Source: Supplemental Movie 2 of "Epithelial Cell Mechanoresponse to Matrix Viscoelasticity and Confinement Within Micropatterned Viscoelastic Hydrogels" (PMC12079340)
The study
The authors make polyacrylamide hydrogels whose stiffness (about 0.3 kPa, "soft", or about 3 kPa, "stiff") and stress relaxation (elastic or viscoelastic) are set independently, and test how these properties, and confinement on narrow fibronectin lines, affect single human breast epithelial cells (MCF-10A).

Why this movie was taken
It is one of four time lapses, one per gel type, of cells on unpatterned gels; this one is the stiff viscoelastic gel (about 3 kPa, stress-relaxing). The gel surface is coated evenly with fibronectin. Cells were plated sparsely at least 24 h earlier and treated with mitomycin C for 1 h before filming to block division. Single panel, transmitted-light DIC in grey, no fluorescent marker, 20x objective. One image every 3 min for 15 h (301 frames); printed clock in hh:mm, 00:00 to 15:00. Scale bar 100 µm.

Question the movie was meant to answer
How do individual cells behave on a stiff viscoelastic gel over 15 h, and how much, if at all, do they move and change shape?

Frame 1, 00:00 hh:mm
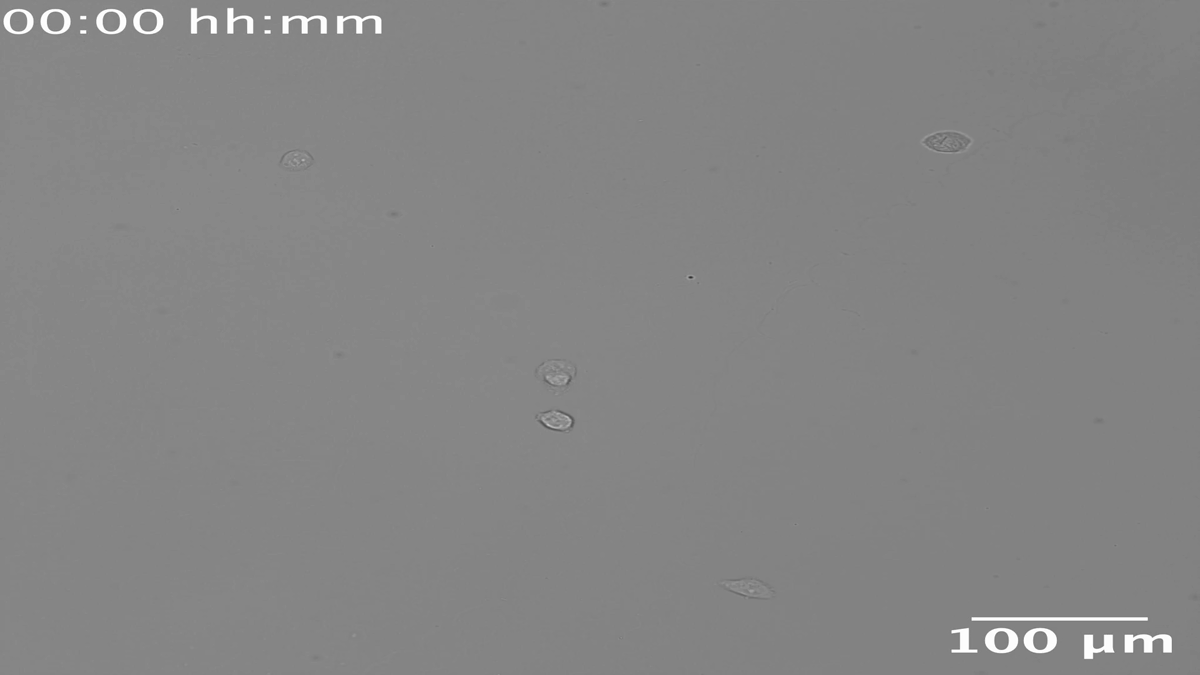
These MCF-10A breast epithelial cells grip the fibronectin on the gel through integrins, which link the matrix to actin. From other work, actin polymerisation pushes the membrane outward while myosin II pulls on the adhesions, and the gel's resistance determines how far adhesions grow and how well the cell spreads, polarises and crawls. A 3 kPa gel should resist enough to support adhesions, but because this one relaxes stress, the resistance fades under a sustained pull. The experiment asks whether that still gives useful traction. With mitomycin C blocking division and the cells plated sparsely, changes in shape or position should mostly reflect single-cell mechanics.

At least a day after plating, the five isolated bodies are attached but only modestly spread, roughly 20 to 30 µm across. The picture appears squeezed along one axis, so the cells are rounder than they look: the left cell and the lower one of the central pair are compact, the upper right cell is only mildly tapered, and the lowest is the one clear spindle, suggesting adhesion concentrated at opposite poles. The upper body of the central pair has two parts, a thick compact lobe nearer its neighbour and a thinner, flatter lobe beyond, meeting at a curved border. This could be one polarised cell with a lamella, or two cells pressed together. A visible gap separates it from its neighbour, which is thick and compact with a small protruding tip. One frame cannot show whether any cell is migrating.

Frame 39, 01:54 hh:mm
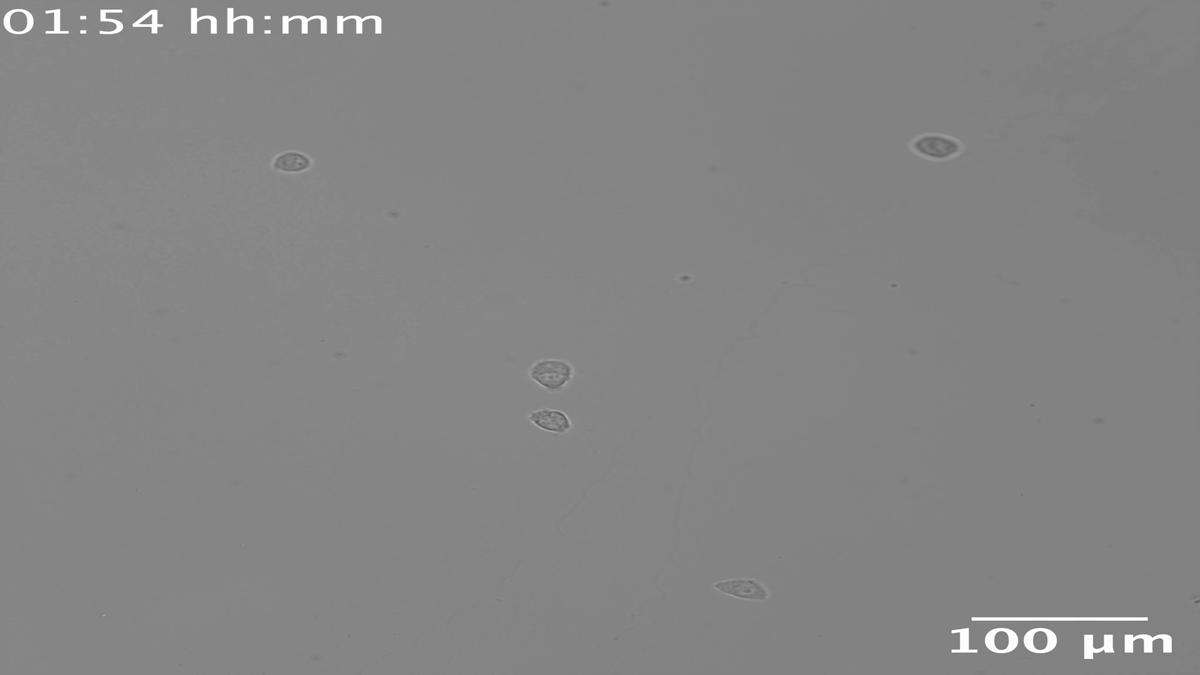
The cells keep remodelling their edges but barely travel, so over nearly two hours protrusion and retraction mostly cancel out. Measured against a speck on the gel, which drifts about 3 µm together with the cells, three of the five bodies end within about 1 µm of where they began. The upper right cell is the exception, displaced by about 5 µm while its pointed ends blunt, suggesting one or both poles lost some grip. The left cell swings about 4 µm to one side by 00:51 and is back by 01:54, passing through a dome, a rounder form and a dome again, so its displacement does not last either.

In the central pair, the upper body keeps its thinner lobe on the side away from its neighbour, and the compact lobe gathers to a point on the near side by 01:15, yet neither advances. Either one cell is polarised without moving, or two apposed cells hold each other in place. The neighbour rounds up by 00:24, then forms a small tip again by about 00:51. The two bodies remain separate, and the lowest cell stays tapered.

Adhesions probably turn over before any front dominates, perhaps because the gel relaxes under pull. Focus drift alters contrast, so darker cells need not be thicker.

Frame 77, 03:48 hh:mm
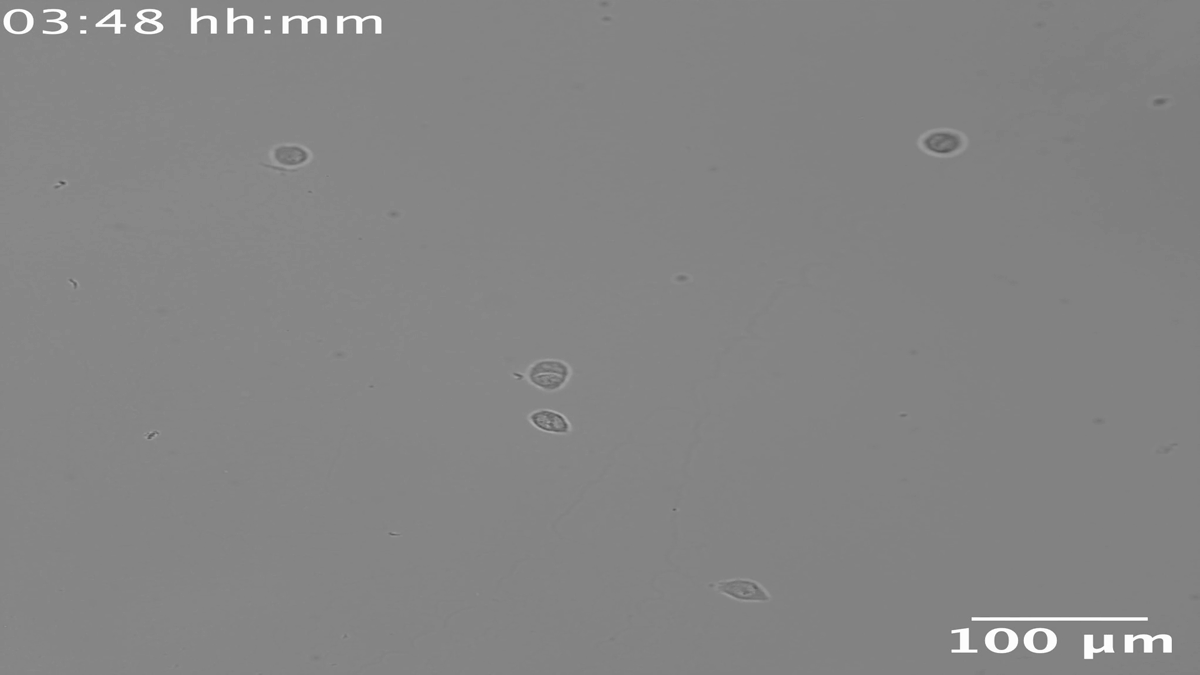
The left cell makes a real but limited move: between 01:54 and about 03:27 its whole outline slides roughly 6 µm obliquely away from the central pair. Both its leading and trailing edges shift by about the same distance, so this is the body relocating rather than stretching, and by 03:48 it has stopped and sits compact and nearly round. Probably its trailing side lost grip and contraction carried the body toward the adhesions still holding. The speck on the gel moves less than 2 µm further, mostly along a different axis, so drift does not explain it.

The other cells also lose tapered ends. The upper right cell is still broad at 03:09, then draws in its left end by roughly 4 to 5 µm by 03:48 while its opposite edge advances only 1 to 2 µm, which fits actomyosin tension outlasting weak adhesions at one pole. The lowest cell pulls in its pointed left end by about 5 µm by 02:51, rounds up, and is tapered again by 03:27 with a thin point at the opposite end.

The upper central body extends its point toward its neighbour by 02:33, withdraws it by 02:51 and is rounded afterwards, weakening the idea of a stable polarity. The curved line now separates two lobes of similar darkness, so it may be a contact between two cells, though a fold remains possible; no furrow is seen forming.

Gel relaxation could limit adhesion reinforcement, though this movie alone cannot separate that from low intrinsic motility or mitomycin effects.

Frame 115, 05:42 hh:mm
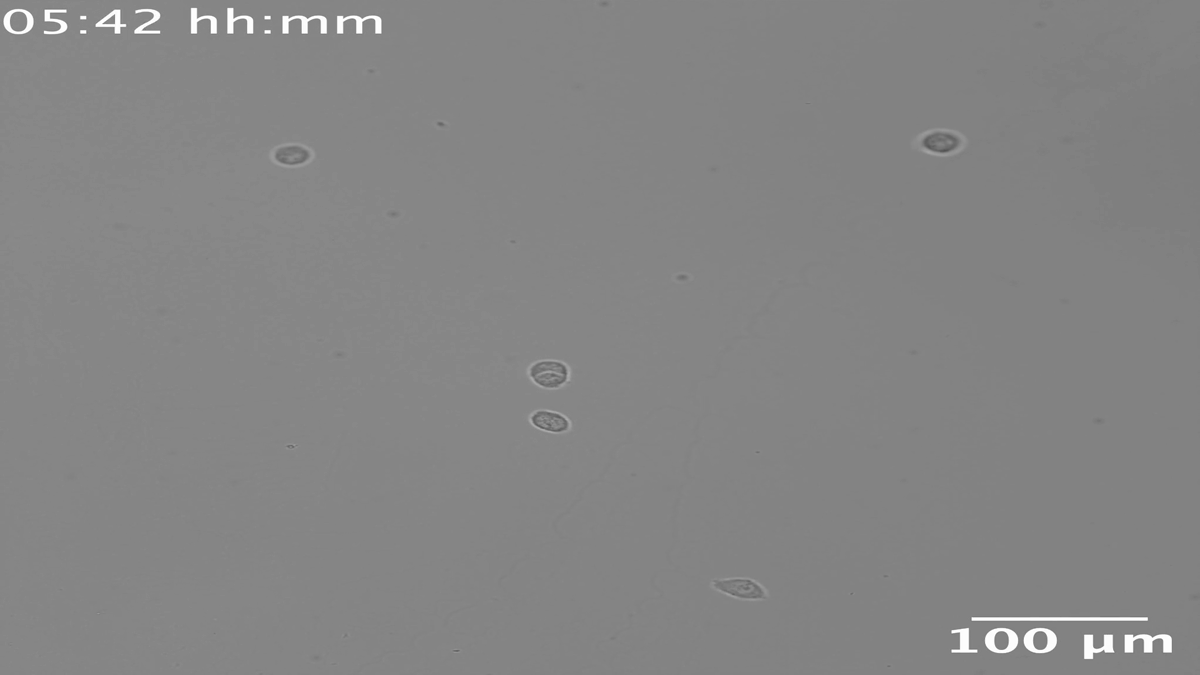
The cells hold their places and stay poorly spread, so for these two hours the system is close to a mechanical standstill: cortical tension appears to balance whatever protrusion and adhesion they manage. All five bodies end within about 2 µm of where they were at 03:48, and the left cell keeps the position it moved to. The lowest cell keeps its taper but rocks back and forth by a couple of micrometres, as if grip shifts between its poles without either one winning. The lower cell of the central pair stays pointed until about 05:24 and is blunter by 05:42, probably another small loss of hold at its ends. The upper right cell remains nearly round, with only a slight, brief point on its left side.

The upper central body still carries its curved line, but no furrow deepens over nearly two hours. In cultured mammalian cells a division furrow closes within about 12 to 31 min of anaphase (PMC9683116), so this is not active furrowing. A stable boundary between two closely apposed cells and a fold within one cell both remain possible, and the similar size of the two lobes fits the first. Weak traction on the relaxing gel would fit the stasis, but so would mitomycin stress.

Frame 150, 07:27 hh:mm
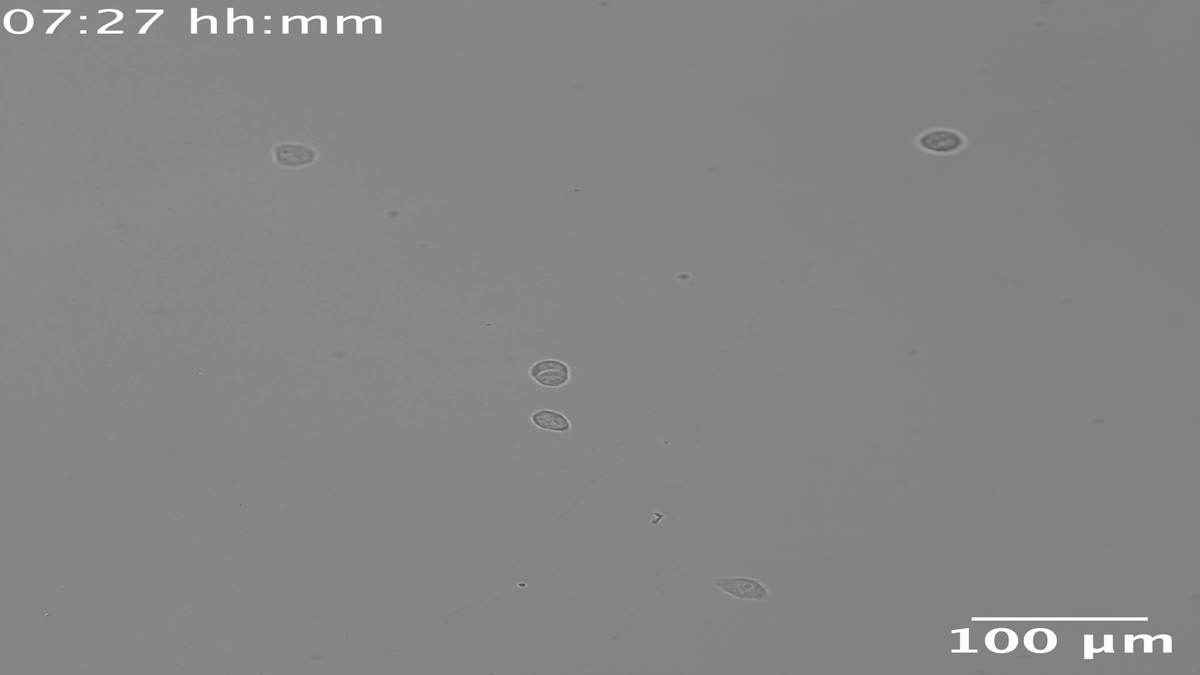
The left cell begins to spread, and lopsidedly, while the others stay nearly in place. From about 06:00 to 07:27 its smooth round outline becomes more angular and paler, and its right and lower edges each advance about 2 µm while its left and upper edges hold. Measured against the speck on the gel, this is the cell's own extension. Its footprint grows by roughly a quarter. Probably actin-driven protrusion found enough new grip on one side to flatten the cell; the paling and the dark spots inside fit a thinner body, but similar spots showed earlier at another focus, so they are weak evidence. Because the opposite edges have not followed, this is spreading rather than crawling.

The upper right cell also protrudes: its left end reaches out by about 4 µm to a point by 06:57, then withdraws about half of it by 07:27, so this front does not last. The lowest cell sharpens its right end around 06:51, then blunts it again. The upper central body keeps its curved line without dividing. So the gel permits some adhesion and shape change, but still no cell turns that into sustained migration.

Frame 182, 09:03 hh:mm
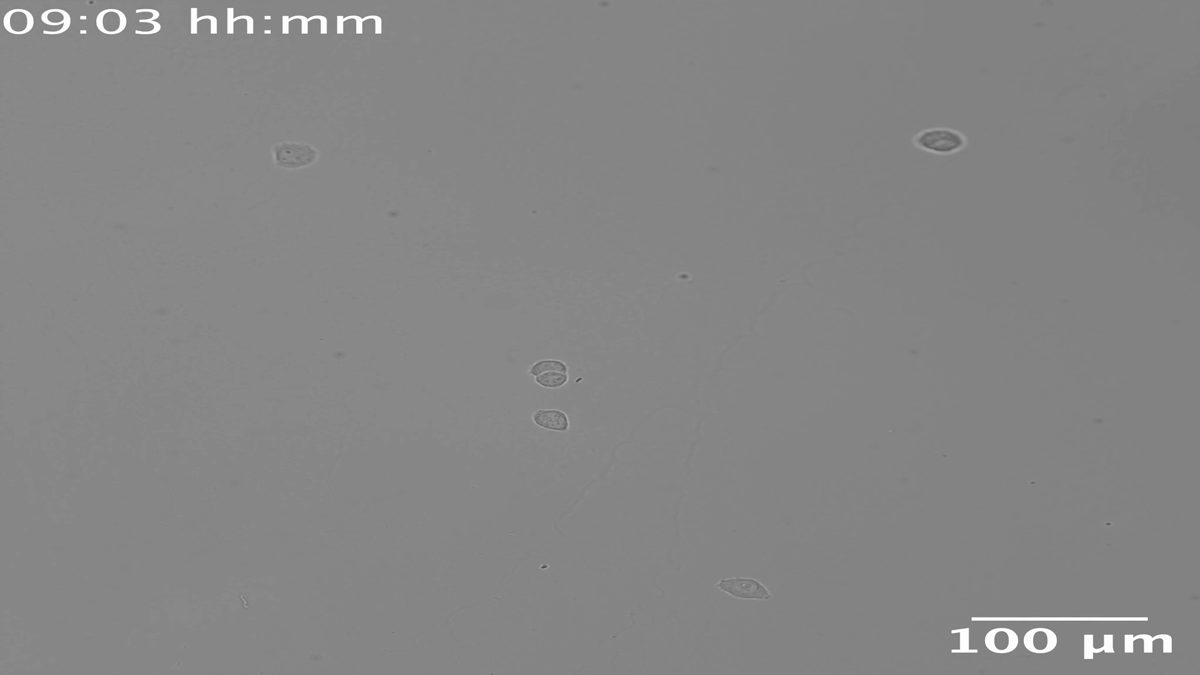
The upper central body now looks like two cells pressed together. Its curved line has become a clear boundary between two rounded lobes, with a notch in the outline at its left end from about 08:00 that is still there at 09:03. This favours two closely apposed cells over a fold or internal boundary. The line has been there for hours, so this is not a fresh division. They may be sisters from before filming, probably held by cadherin contacts that compete with the weak grip on the gel, and a slight shift between them would expose the notch.

The left cell keeps spreading slowly: its lower edge advances by about another 2 µm while its left and upper edges hold, bringing it to roughly 22 to 23 µm across, but its body does not travel. The lower central cell shortens slightly into a blunter, more angular shape, while the lowest cell redistributes its taper into a more even spindle. All stay within about 2 µm of their places, so adhesion still supports reshaping but not travel.

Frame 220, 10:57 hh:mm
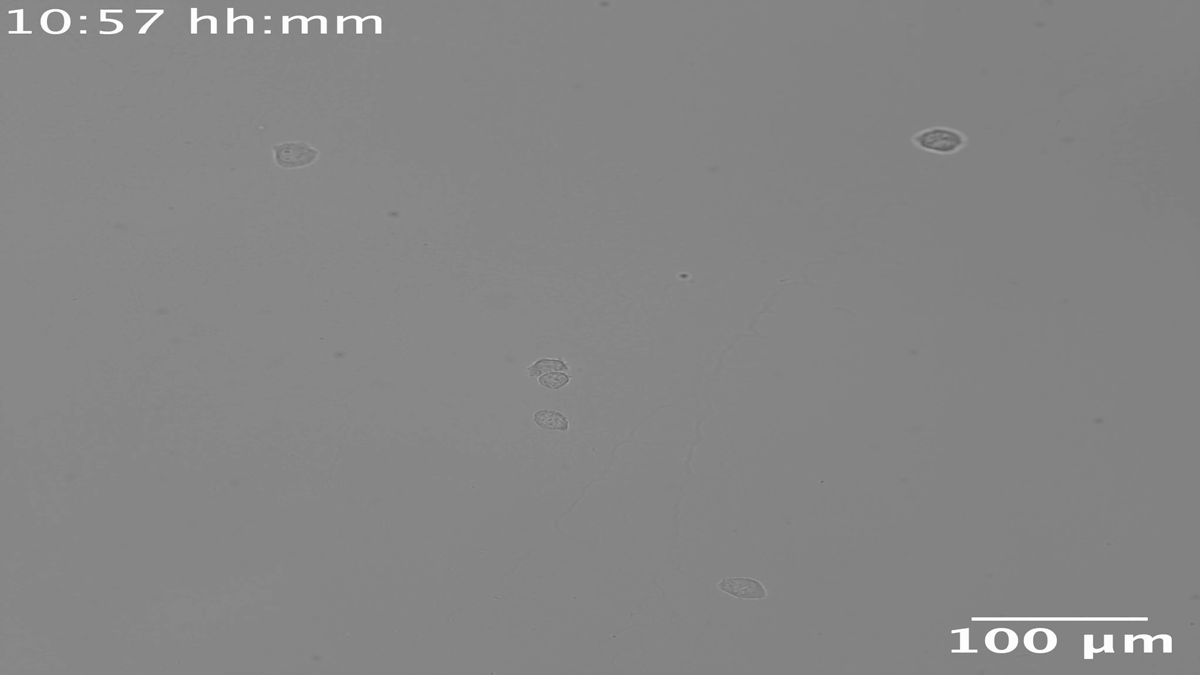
The touching pair is now behaving as two mechanically separate cells, which strengthens the two-cell reading. The upper partner becomes a ragged cap, with its left side reaching out from about 09:27 and short points along its free edge by 09:42 and still visible at 10:57. The lower partner stays smooth and nearly round, offset about 1 to 2 µm to the right, so the notch between them widens while part of the contact holds. The upper cell is probably gaining grip on the fibronectin along its free edge while cortical tension keeps its partner round; cadherin adhesion could be what still joins them, but it is not labelled here.

The lowest cell loses much of its taper and shortens by roughly 4 µm, drawing in both ends, as if its poles lost hold. The lower central cell draws out a small point at one end, so that it is teardrop-shaped by 10:33 and still at 10:57. The left cell keeps its spread area, adding only a small corner, and the upper right cell hardly changes. Local protrusion still produces no travel.

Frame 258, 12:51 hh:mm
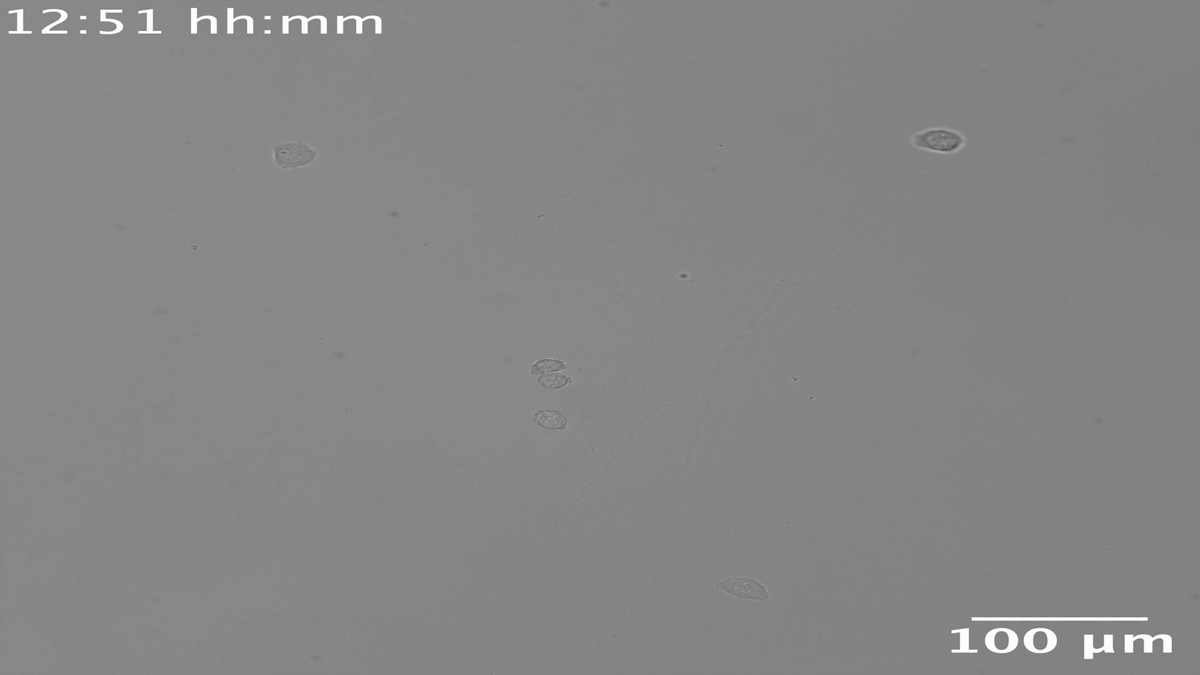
The touching cells keep shifting against each other while each grips the gel separately. The contact broadens and narrows between sampled times, and by 12:51 the notch on the right is deeper, leaving a join mainly on the left. The upper partner is a ragged cap fringed with fine points, and the lower one stays round but now has a small point on its right side. Probably each cell's cortical tension and new substrate adhesions are pulling against the remaining cell–cell adhesion, but neither partner crawls away. If they are two cells, the field holds six cells in all.

The lowest cell regains its spindle, lengthening by about 2 to 3 µm as its right end sharpens again, so the earlier loss of hold at its poles was reversible. The upper right cell ends with a broader, thinner-looking left extension, about 2.5 µm beyond its earlier edge, and its body set to the right, a possible new protrusion, though its earlier ones were brief. The left cell keeps its spread area and its small corner, and the lower central cell keeps a small pointed end. Adhesion is still being rearranged locally without producing travel.

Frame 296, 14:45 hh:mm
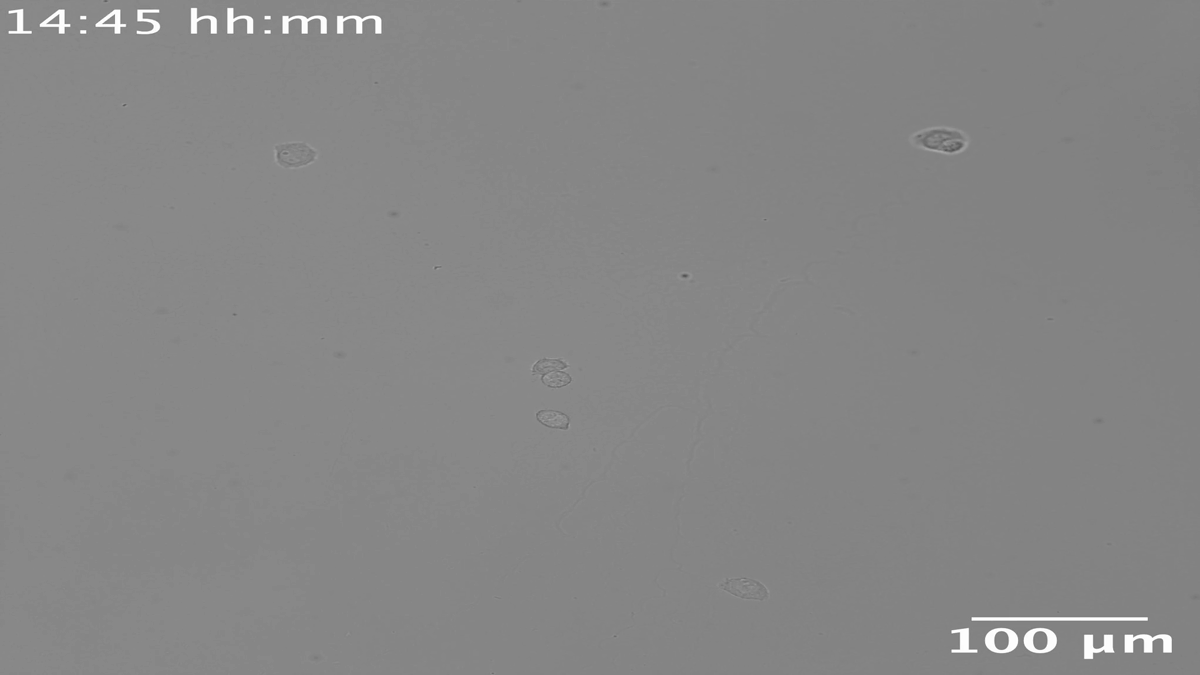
The touching pair is not pulling apart; the two cells stay joined and rearrange. By 14:45 the lower partner, still round, has lost its small right-hand point and sits slightly higher and to the right, where it nests against or slightly under the ragged, crescent-shaped upper partner. Cortical tension and cell–cell adhesion have probably outlasted its weak grip on the gel, though a notch remains on the right.

The upper right cell changes most. Its earlier left extension is gone by about 13:42, so that protrusion failed too. Then, between about 14:27 and 14:33, the cell divides its shape within minutes: a thin margin spreads out again on the left, and a darker, granular lobe about 11 to 12 µm across stands out on the right behind its own curved border, with the right edge bulging by about 2 µm. The lobe could be a contracted cell body behind a flattening front, a fold, or a second cell; its granular contents make a simple bleb less likely.

The lower central cell keeps its teardrop, with the point more drawn out, but its centre moves less than 1 µm. The lowest cell becomes blunter, and the left cell keeps its spread area. After nearly 15 h, most cells are within 2 µm or so of where they began, and the left cell, the furthest, is about 5 µm away: these cells reshape continually but do not migrate in a sustained way.

